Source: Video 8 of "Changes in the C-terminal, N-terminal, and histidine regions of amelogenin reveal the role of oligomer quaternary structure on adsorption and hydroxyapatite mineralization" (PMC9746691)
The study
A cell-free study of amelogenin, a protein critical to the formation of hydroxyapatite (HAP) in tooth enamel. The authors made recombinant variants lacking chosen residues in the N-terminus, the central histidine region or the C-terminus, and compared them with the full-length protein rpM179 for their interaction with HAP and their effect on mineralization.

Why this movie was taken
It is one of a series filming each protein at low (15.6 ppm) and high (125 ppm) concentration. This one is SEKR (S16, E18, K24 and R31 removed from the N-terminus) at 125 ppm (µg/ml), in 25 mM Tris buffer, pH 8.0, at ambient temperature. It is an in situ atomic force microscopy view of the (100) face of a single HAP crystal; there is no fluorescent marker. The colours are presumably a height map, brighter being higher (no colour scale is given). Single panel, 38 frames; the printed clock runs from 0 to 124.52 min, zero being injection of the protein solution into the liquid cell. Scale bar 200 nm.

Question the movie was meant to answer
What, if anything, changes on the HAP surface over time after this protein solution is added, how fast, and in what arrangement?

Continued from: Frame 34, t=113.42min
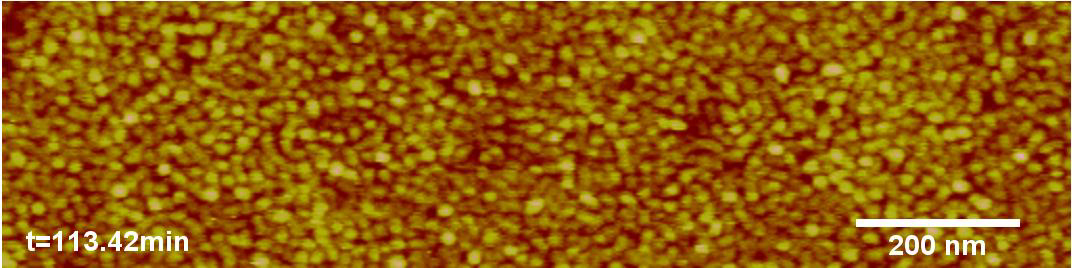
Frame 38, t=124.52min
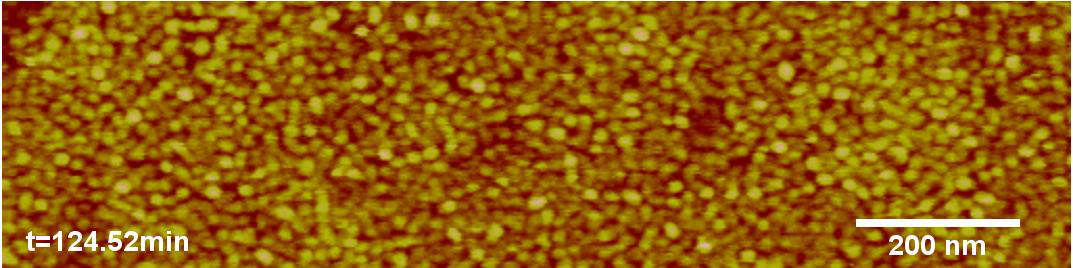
The SEKR layer ends the movie anchored but still locally remodelling, with no clear net gain in coverage over these eleven minutes. After a drift of several nanometres, the central tall particle, the coated hollow right of centre and the upper-left pit persist.

Left of centre, a tall particle dropped over successive scans to a lower, broader patch, probably by shedding subunits or flattening. About 30 nm away, a modest particle became larger and rounder and stayed so, as expected if it recruited protein; nothing shows that it came from the loser. The tall member of a pair above the scale bar has also faded while its neighbour stays tall, so a general loss of height contrast is unlikely.

Over two hours, therefore, SEKR bound within minutes, filled gaps ever more slowly, then exchanged or rearranged material in a thin, disordered coat that follows the pits of the crystal beneath. Losing these four residues does not prevent binding. Nor can it be blamed for the missing order, since full-length rpM179 at the same concentration, in its own movie, shows no regular array either. Whether the deletion changes particle size or the small remaining gaps is open, because the height scales of the two movies are not given.

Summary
Amelogenin is a largely disordered protein that self-associates and binds hydroxyapatite through charged and polar side chains. At 0 min the crystal's (100) face was nearly bare, with terraces, islands and pits. By 1.98 min SEKR had adsorbed as rounded particles, mostly about 12–23 nm wide at half height, probably oligomers or small nanosphere-like assemblies. By 4.28 min these had stayed in place and broadened to about 20 nm, while new particles filled the mineral between them, as expected of multipoint attachment. Filling then slowed steadily, without a pause: particle number rose by about a quarter from 6.82 to 23.20 min, but only by about a tenth in the remaining hundred minutes. Single assemblies rose and fell throughout. Gains outnumbered losses until about 35–40 min, after which the two balanced and coverage hardly changed. At 124.52 min the coat was still thin and disordered, with no common alignment or clear second tier, and the original pits still showed through it.

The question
SEKR rapidly covers the crystal with a dense, disordered layer of particles. Comparing 0 with 1.98 min shows binding within two minutes; 4.28–23.20 min shows the gaps filling; 42.37, 64.98 and 124.52 min show a lasting layer with local changes and no regular array. The movie answers clearly what appears, how fast and in what arrangement. It answers only partly what the later height changes mean, because height cannot separate protein exchange from reshaping or tip effects, and no scans fall between 78.83 and 103.80 min. Ser16, Glu18, Lys24 and Arg31 are not required for binding at 125 ppm. In the companion movies SEKR at 15.6 ppm binds as similar particles, but takes tens of minutes to crowd the face, so the rate depends on concentration. Neither that coat nor rpM179 at 125 ppm forms a regular array, so the disorder is not peculiar to this deletion. Binding strength was not measured.

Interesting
Anchored assemblies coexist with remodelling. About three-quarters of the tallest particles at 42.37 min still had a particle in place at the end (about a third would match by chance), yet only about half were still among the tallest third. Subunits may be lost and recruited while assemblies hold their sites. I am fairly confident of the turnover. I see no sign of direct transfer, because gains and losses in separate neighbours were essentially independent. Washing out free protein, varying tip force and adding labelled SEKR would separate exchange, recruitment and tip damage.

The coat copies the mineral's relief. The wide dark areas right of centre and in the middle match pits in the bare crystal, so they are probably coated hollows rather than mineral that rejects protein. The small gap beside the central tall particle lay over flat terrace and narrowed but never closed; repulsion or a poor local site could exclude protein there. I am confident of the first and moderately sure of the second. Sharper tips and changed ionic strength would test it.

Low patches became compact, tall particles in place, as at 64.98 min. Loose protein may condense or recruit chains; my confidence is low to moderate. Calibrated particle volumes would help: compaction should conserve volume, whereas recruitment should increase it.

